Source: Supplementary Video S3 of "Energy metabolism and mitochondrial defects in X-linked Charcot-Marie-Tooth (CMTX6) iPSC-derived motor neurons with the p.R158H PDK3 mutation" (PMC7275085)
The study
The authors make motor neurons from induced pluripotent stem cells of a patient with CMTX6, an X-linked form of Charcot-Marie-Tooth neuropathy caused by the p.R158H mutation in PDK3, a mitochondrial kinase that phosphorylates and inhibits the pyruvate dehydrogenase complex. They compare them with motor neurons from the same line after gene correction (isogenic control), and film organelles moving in the axons.

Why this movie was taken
It is the drug-treated condition of the mitochondrial transport experiment. Patient motor neurons at day 31 of differentiation were given 2.5 mM dichloroacetate (DCA), a pan PDK inhibitor, for 24 h. At day 32 live cells were stained with 200 nM MitoTracker Deep Red for 45 min, which labels mitochondria (shown here in white on black), then put in fresh medium. Single panel, confocal, 63X magnification, one image every 2 s for about 5 min; the printed clock (min:s) runs from 00:00 to 04:58. Scale bar 50 µm. Companion movies show untreated patient and isogenic neurons.

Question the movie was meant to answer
How do mitochondria in the axons of patient motor neurons behave after DCA treatment, which ones move, and how fast?

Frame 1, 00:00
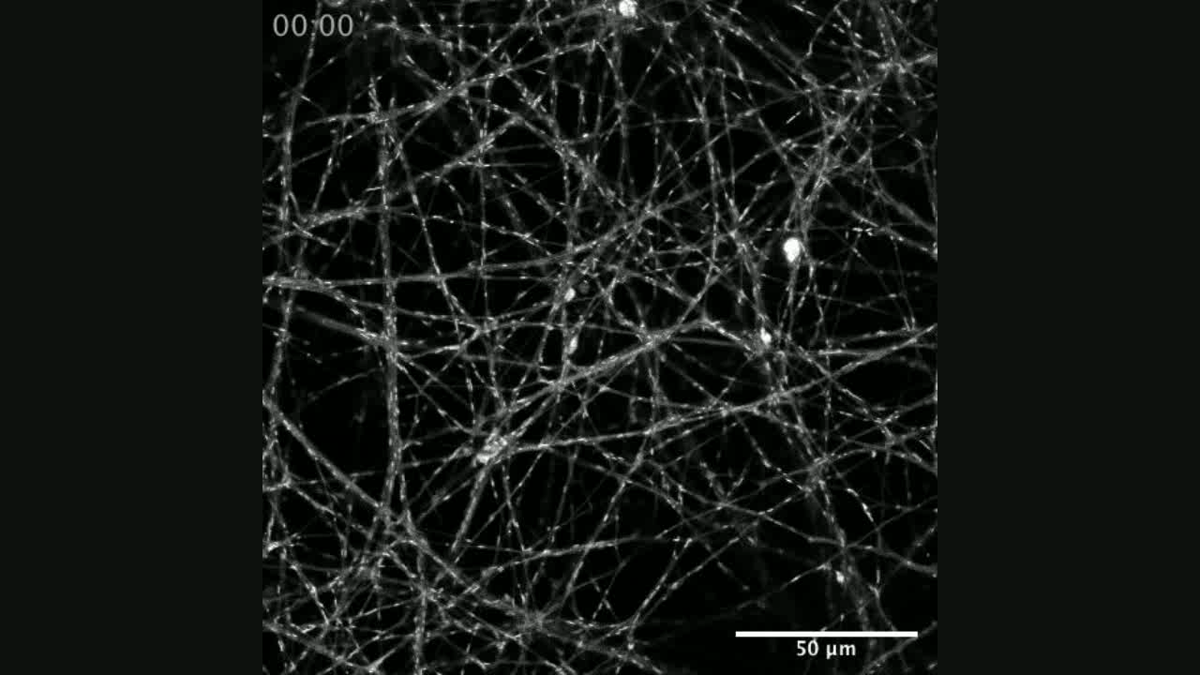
These patient motor neurons have built a dense mesh of long, thin neurites, many gathered into bundles, and their mitochondria are spread along it as separate short rods, mostly about 1 to 3 µm long. In axons generally, kinesin-1 carries mitochondria outward along microtubules and dynein carries them back, both coupled through Miro and TRAK adaptors. Many mitochondria stay docked, supplying ATP and buffering calcium locally.

The R158H kinase is known to be overactive: it keeps pyruvate dehydrogenase phosphorylated, so less pyruvate enters the mitochondria as acetyl-CoA and ATP falls. DCA inhibits PDKs and should reopen that step. The movie tests whether, after 24 h of the drug, the mitochondria travel, and how fast.

At the start, mitochondria occupy neurites throughout the field, so the distal network is stocked. Their clear labelling suggests they were polarised when loaded, since MitoTracker uptake depends largely on membrane potential, but it does not measure ATP. The weaker haze along the neurites is probably unresolved mitochondria and background dye. A few intensely labelled bodies, the largest about 5 to 6 µm across, could be axonal swellings packed with mitochondria or remnants of dying cells. One frame cannot separate docked from moving mitochondria, nor tell direction, because no cell body is clearly identifiable.

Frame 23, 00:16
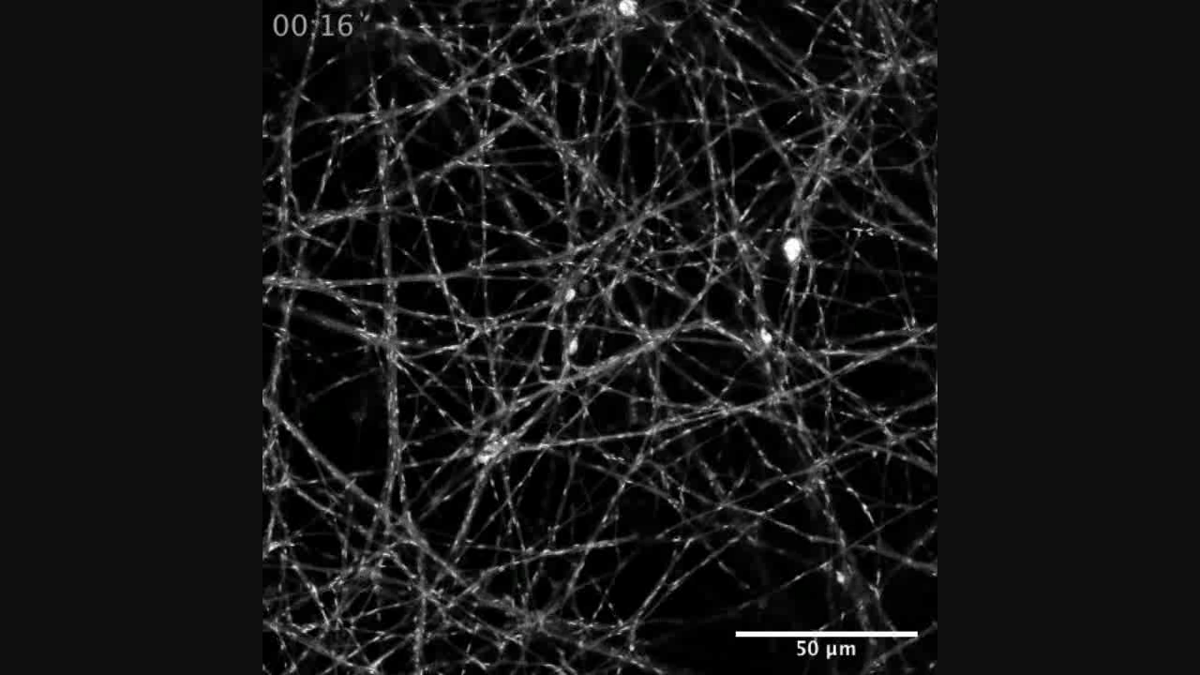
Motor-driven transport is already running among a mostly stationary population. On a thin neurite roughly 30 µm from the largest bright body, one compact mitochondrion slides along its track by about 3.5 µm between 00:08 and 00:14, near 0.6 µm/s, then holds still. In the central mesh, close to the small bright bodies, another advances about 5 µm at roughly 0.4 µm/s. Successive images link each of them step by step in one direction, which diffusion or flicker would not produce, so kinesin or dynein is probably pulling. Which motor is unknown, because neither cell bodies nor axon tips can be identified.

Most of the brighter mitochondria, roughly four in five, still have one at the same site after these 16 seconds. Anchoring probably holds many of them: in axons generally, syntaphilin tethers mitochondria to microtubules, and rising calcium can disengage motors through Miro. A large stationary pool is normal, so it does not show that DCA failed.

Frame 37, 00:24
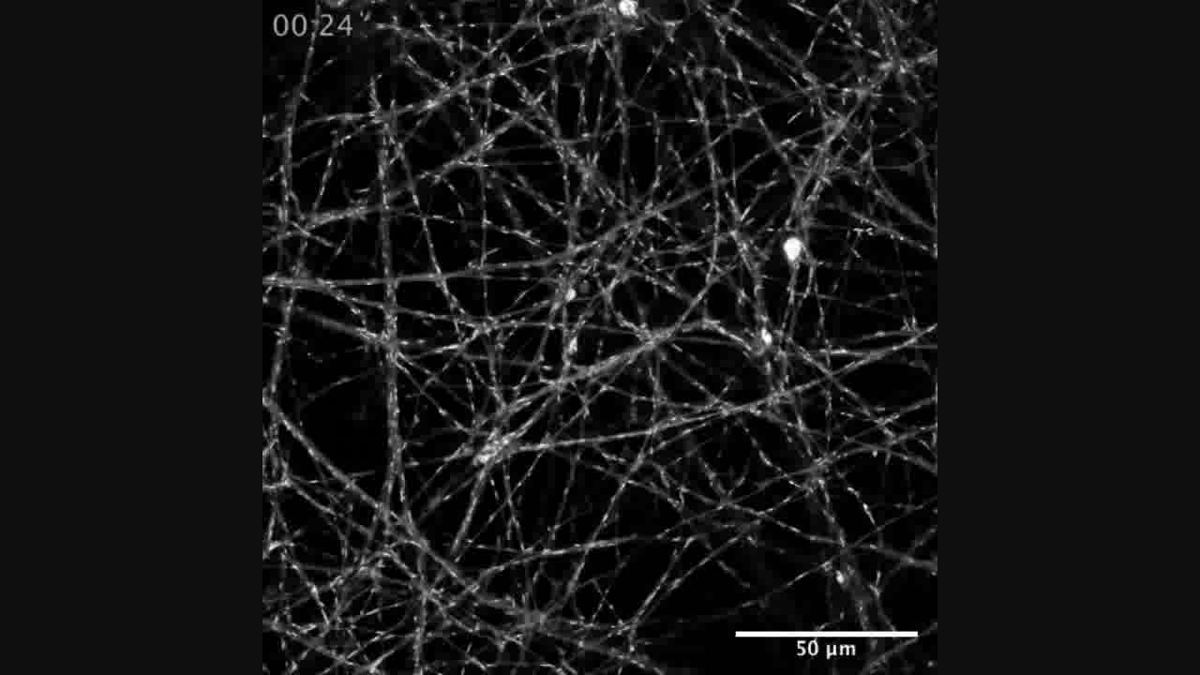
The mitochondrion that ran on the thin neurite now shows the stop-and-go character of axonal transport. It rests at one spot until about 00:20, then sets off again in the same direction toward a crossing in the mesh, a few micrometres at most by 00:24. A pause of about 6 seconds followed by a restart in the same direction suggests that its motors stayed engaged or re-engaged quickly, rather than handing over to the opposing motor. In axons generally, such pauses come from obstacles, from tug-of-war between kinesin and dynein, or from brief calcium rises acting through Miro.

Most other mitochondria hold their order along the isolated neurites and long bundles, so the network itself is steady and the run is real movement within it. The small bright bodies near the centre keep their strength and shape over these 8 seconds. One run shows that transport exists after DCA, not that DCA restored it.

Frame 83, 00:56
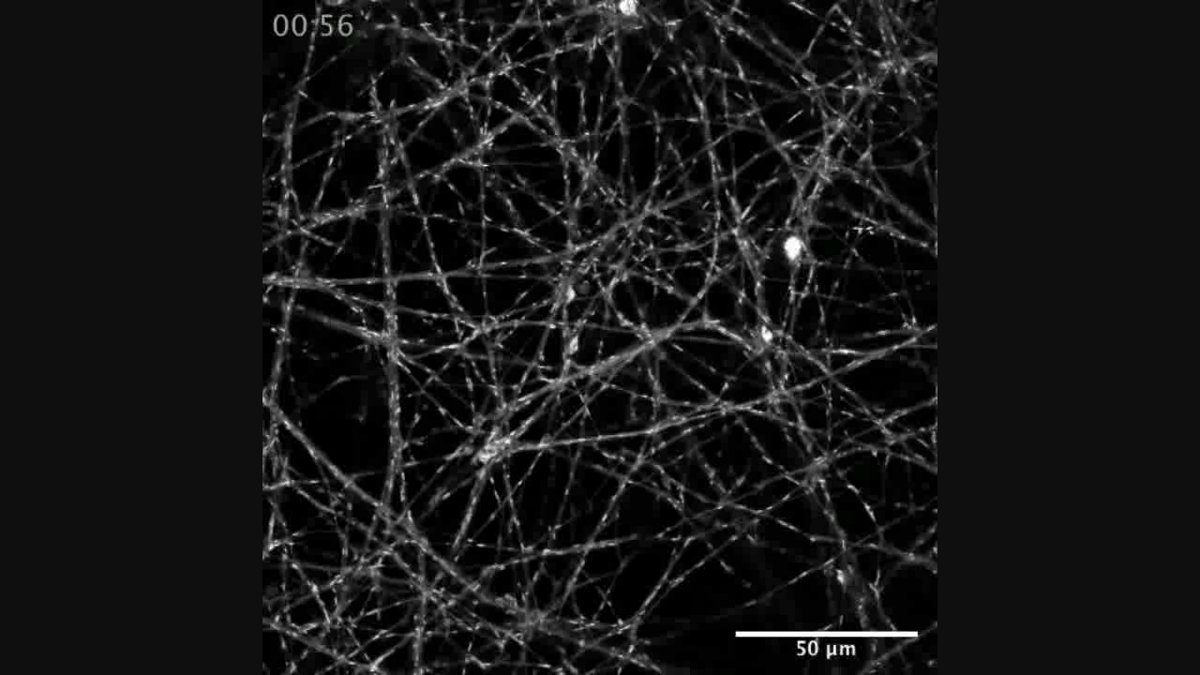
Several mitochondria travel along thin neurites while most of the pool stays put. One climbs about 9 µm in 12 seconds toward the second bright body from the neurites below it, averaging 0.7 µm/s and quickening as it goes. Another runs about 6.6 µm in 14 seconds on a neurite in the central mesh, near 0.5 µm/s. A third starts along a thin neurite beneath the far end of the long central bundle and covers only about 5 µm in 32 seconds, alternating small advances with rests. These speeds are typical of motor-driven transport in other neurons. The difference between fast and halting travellers probably lies in how continuously the motors are engaged rather than in the tracks alone.

The short pair beside the largest bright body and many rods along the bundles hold their places for all 32 seconds, so they are anchored, confined or simply without active motors. Direction toward cell body or axon tip cannot be assigned. The upper small central body dims slightly but stays in place.

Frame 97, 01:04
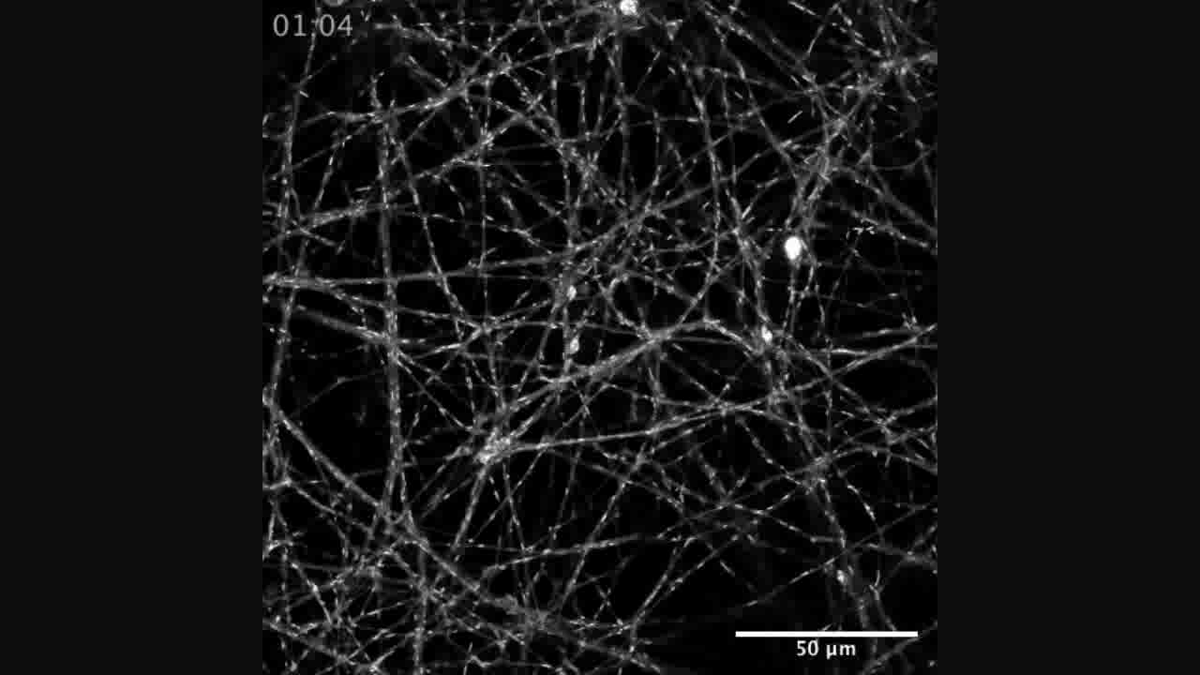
The traveller beneath the long central bundle has slowed but not stopped: it creeps about 1 µm in these 8 seconds, near 0.1 µm/s, in the same direction as before. That is well below its own earlier bursts, so its motors are probably engaging only part of the time, or it is squeezing past other material in a thin neurite. It lies on a sparse neurite with few neighbours and can be followed from image to image, so it is not confused with a resident rod.

Most mitochondria hold still. The short pair beside the largest bright body has now held for 40 seconds, which makes a stable stop more likely than a brief pause between steps, and the rods along the long bundles keep their order. Mobile and stationary mitochondria therefore coexist within the same field, as in other neurons. Whether DCA changed the moving share needs the untreated and isogenic neurons for comparison.

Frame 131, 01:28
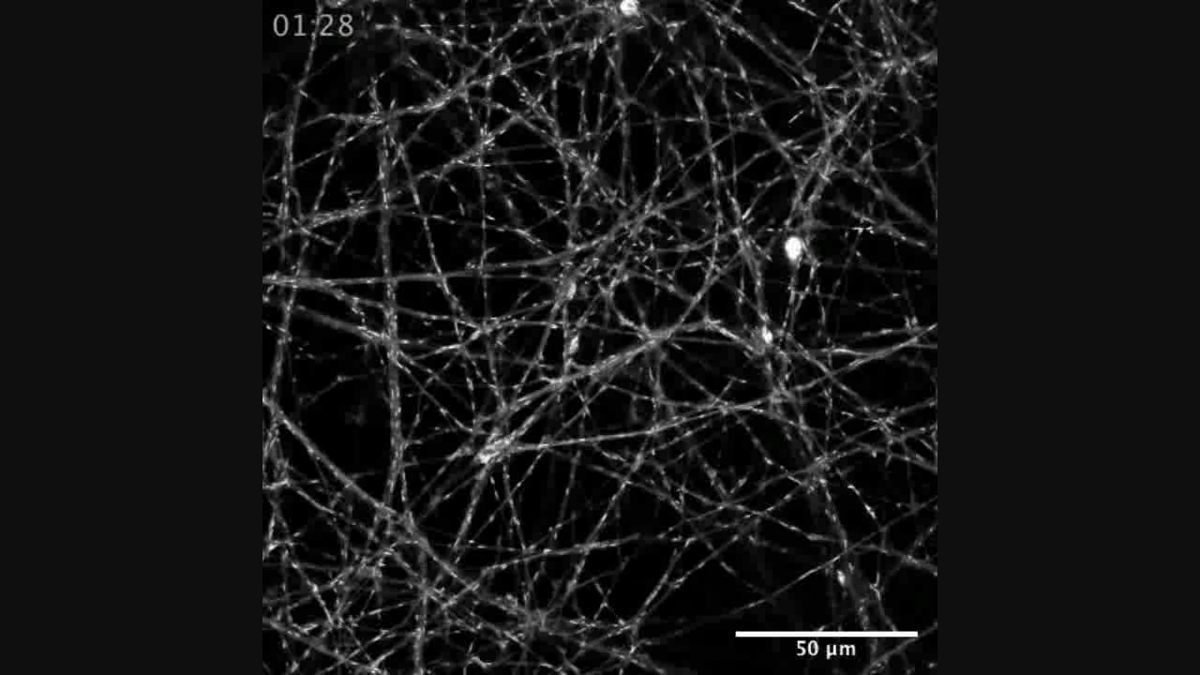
The traveller beneath the long central bundle picks up speed and covers about 8 µm in these 24 seconds, near 0.33 µm/s, still in the same direction along its thin neurite toward those under the second bright body. Its return to steady motion after crawling shows that the slow phase was a reversible change in transport, not capture by an anchor. In axons generally, a mitochondrion can switch this way as more motors engage or calcium falls around Miro.

The contrast with an isolated oblique rod above the largest bright body is sharp: that rod keeps its place and angle throughout, with net drift under about 1 µm. It is confined or tethered, while a neighbour some 60 to 70 µm away moves freely, so stillness here is a property of individual mitochondria rather than a general stop.

The upper small central body loses about 15% of its strength and becomes longer and less round, while the lower one dims too. Rearrangement within the bodies or a slight focus change could explain this better than depolarisation, because mitochondria nearby keep their label.

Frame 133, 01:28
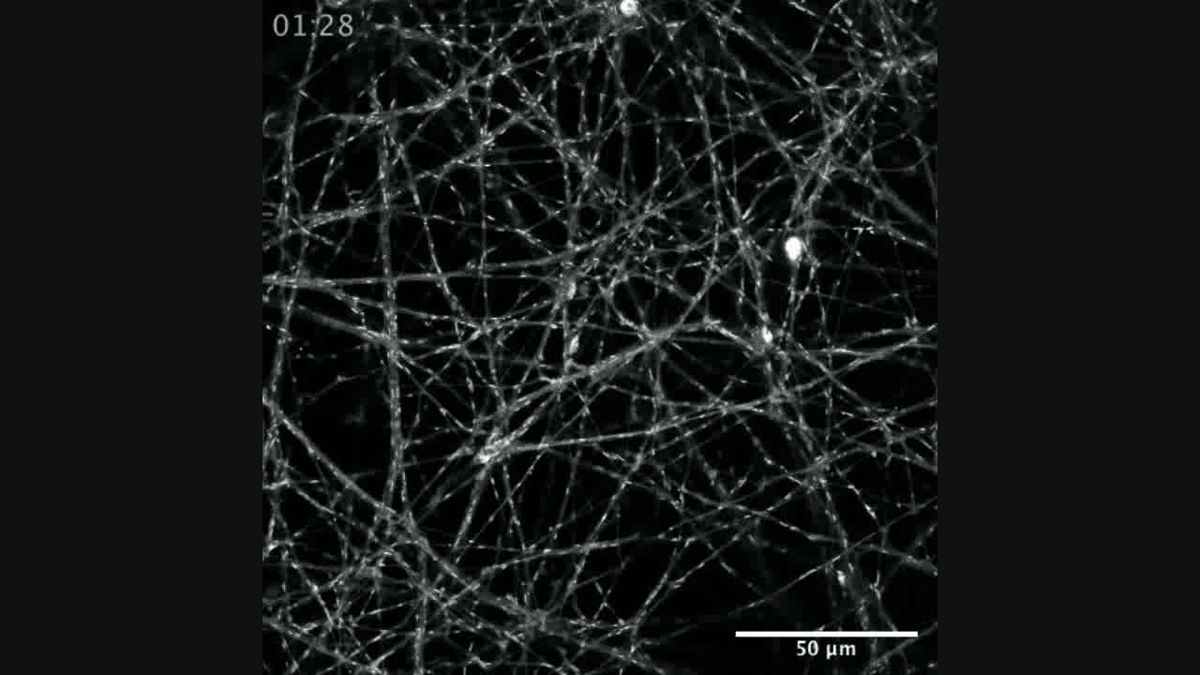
The mitochondria show no movement here, and none should be expected: the clock reads 01:28 in both frames, so this is the same moment of the recording, not a new 2-second step. It adds nothing to the evidence for stationary or moving pools and gives no speed.

The pair is useful as a control. Individual mitochondria look slightly softer or differently bright although no biological time has passed, so isolated flickers should not be counted as motor-driven steps. The control also shows what encoding cannot explain. The upper small central body differs by only about 3% between these frames, much less than the dimming it showed over the previous 24 seconds, so that change probably reflects focus or a real change of shape. Nor can flicker imitate a mitochondrion that steps one way along a neurite through ten or more images. Both the traveller beneath the central bundle and the resting oblique rod therefore still stand.

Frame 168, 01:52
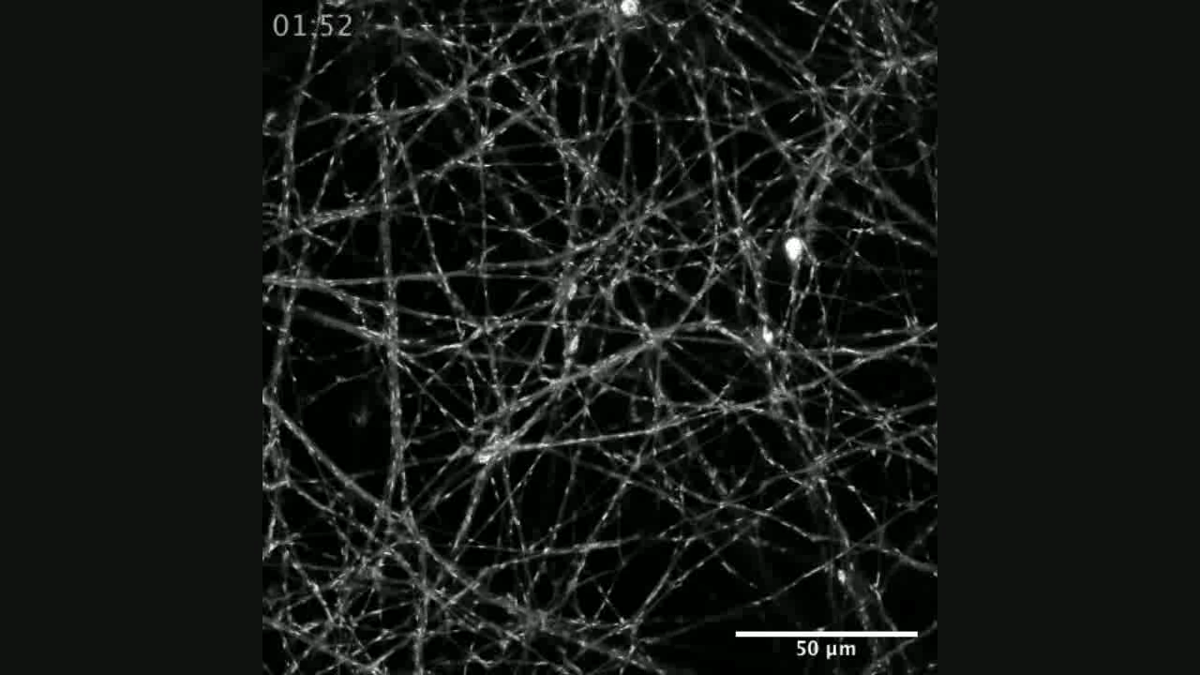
The traveller beneath the long central bundle finishes its visible run, covering about 7 µm in 14 seconds, near 0.5 µm/s, before it enters the crowded neurites below the second bright body and can no longer be told from its neighbours. Since about 00:24 it has covered roughly 21 µm at an average of 0.27 µm/s, pauses included. Later in the interval a mitochondrion emerges beside the cluster where the long bundles converge and runs away from it, about 8 µm in 10 seconds, near 0.8 µm/s. The cluster is therefore not a dead end for mitochondria.

Two such runs show that at least some motors have enough ATP and intact tracks in these neurites. That bears on transport only: it does not measure how much ATP DCA has restored.

The isolated oblique rod keeps its place and angle, and the short pair beside the largest body also stays. Syntaphilin-type docking, disengaged motors or simple confinement would all look alike.

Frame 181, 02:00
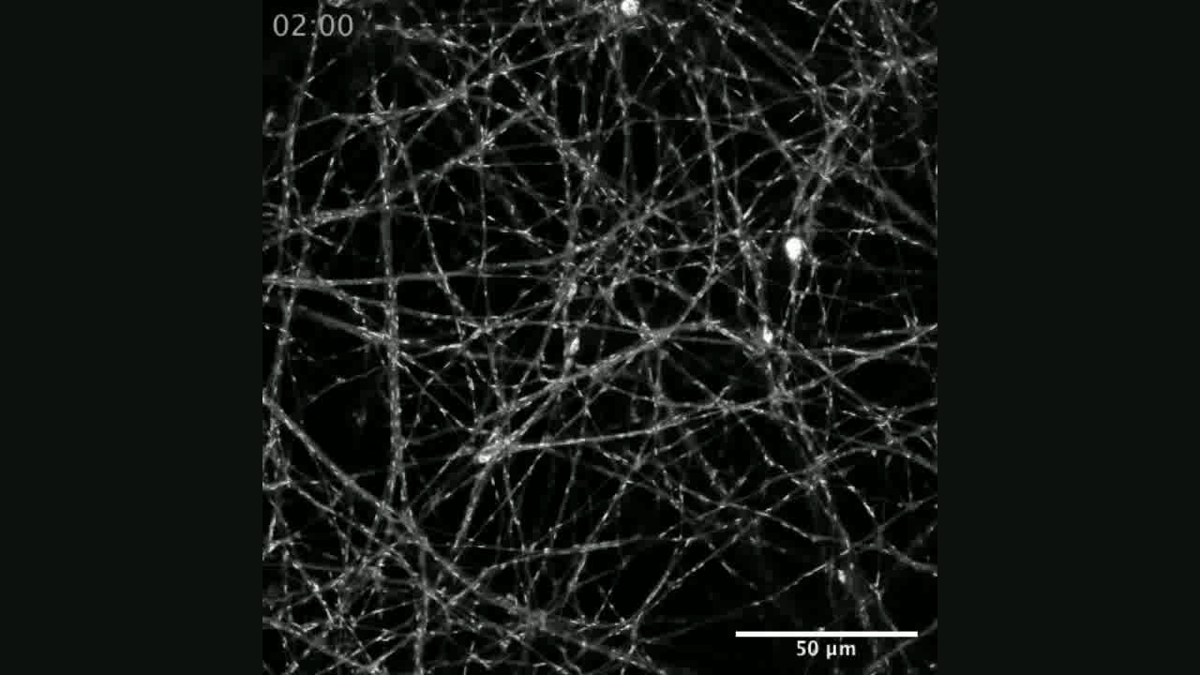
A new run begins on the thin oblique neurite that borders the open gap between bundles: one mitochondrion advances about 3 µm in these 8 seconds, near 0.4 µm/s. It had rested there beforehand, so this is a switch from paused to moving. In axons generally, such a switch can follow release from a docking protein or renewed coupling of motors through Miro and TRAK, but the label cannot say which. The neurite is sparse enough for the same mitochondrion to be followed in every image.

The rest of the pool is mostly still. The isolated oblique rod above the largest bright body has now kept its place and angle for 56 seconds. A mitochondrion that stays put can still supply ATP to its stretch of axon, so DCA could improve local energy supply through reopened pyruvate entry without setting more of them moving; this label cannot test that.

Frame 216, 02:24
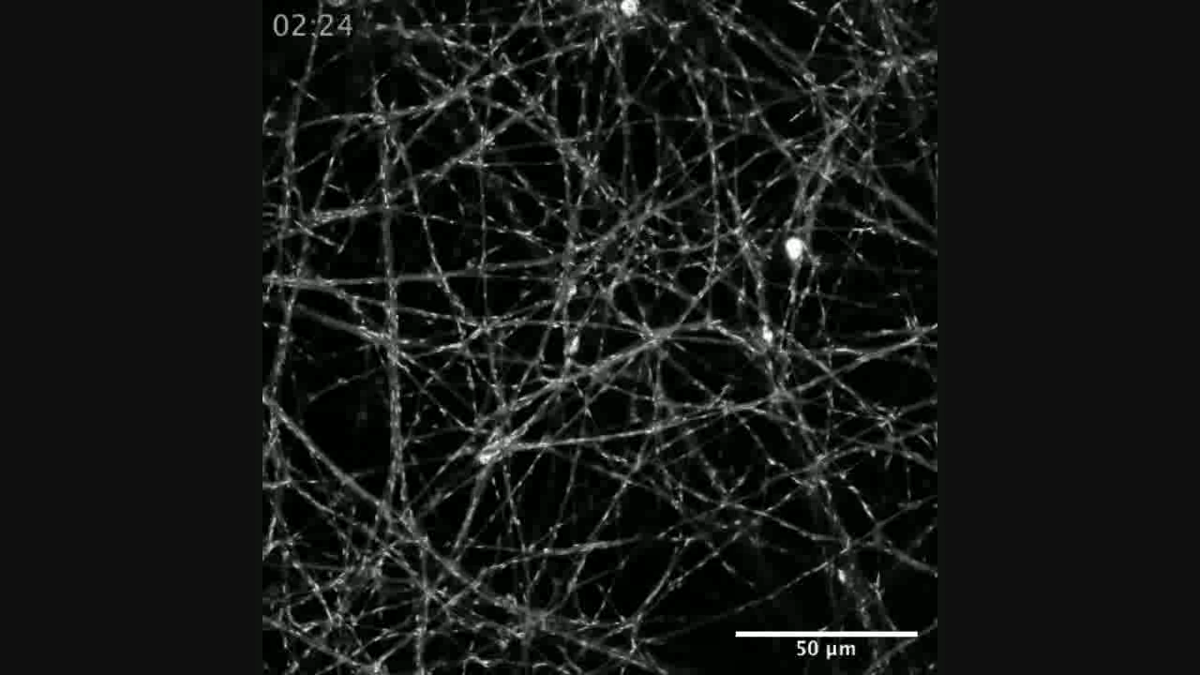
The run on the thin oblique neurite continues: the mitochondrion advances about 7 µm in 24 seconds, near 0.3 µm/s, and passes the site of another mitochondrion that stays where it is. Behind it, from about 02:10, a second, fainter one follows in the same direction on the same neurite. A traveller that gets past a resident shows that a stationary mitochondrion does not block even a slender neurite, and that the track beside it remains usable. The resident is therefore held by its own docking or lack of motor engagement, not by a local jam.

Faster runs occur elsewhere: one mitochondrion covers about 7 µm in 10 seconds, near 0.7 µm/s. The isolated oblique rod has held for 80 seconds and the short pair beside the largest body for two minutes, with no out-and-back excursion by the rod. In other neurons, moving mitochondria are usually a minority whose runs are separated by long pauses, which is the pattern here.

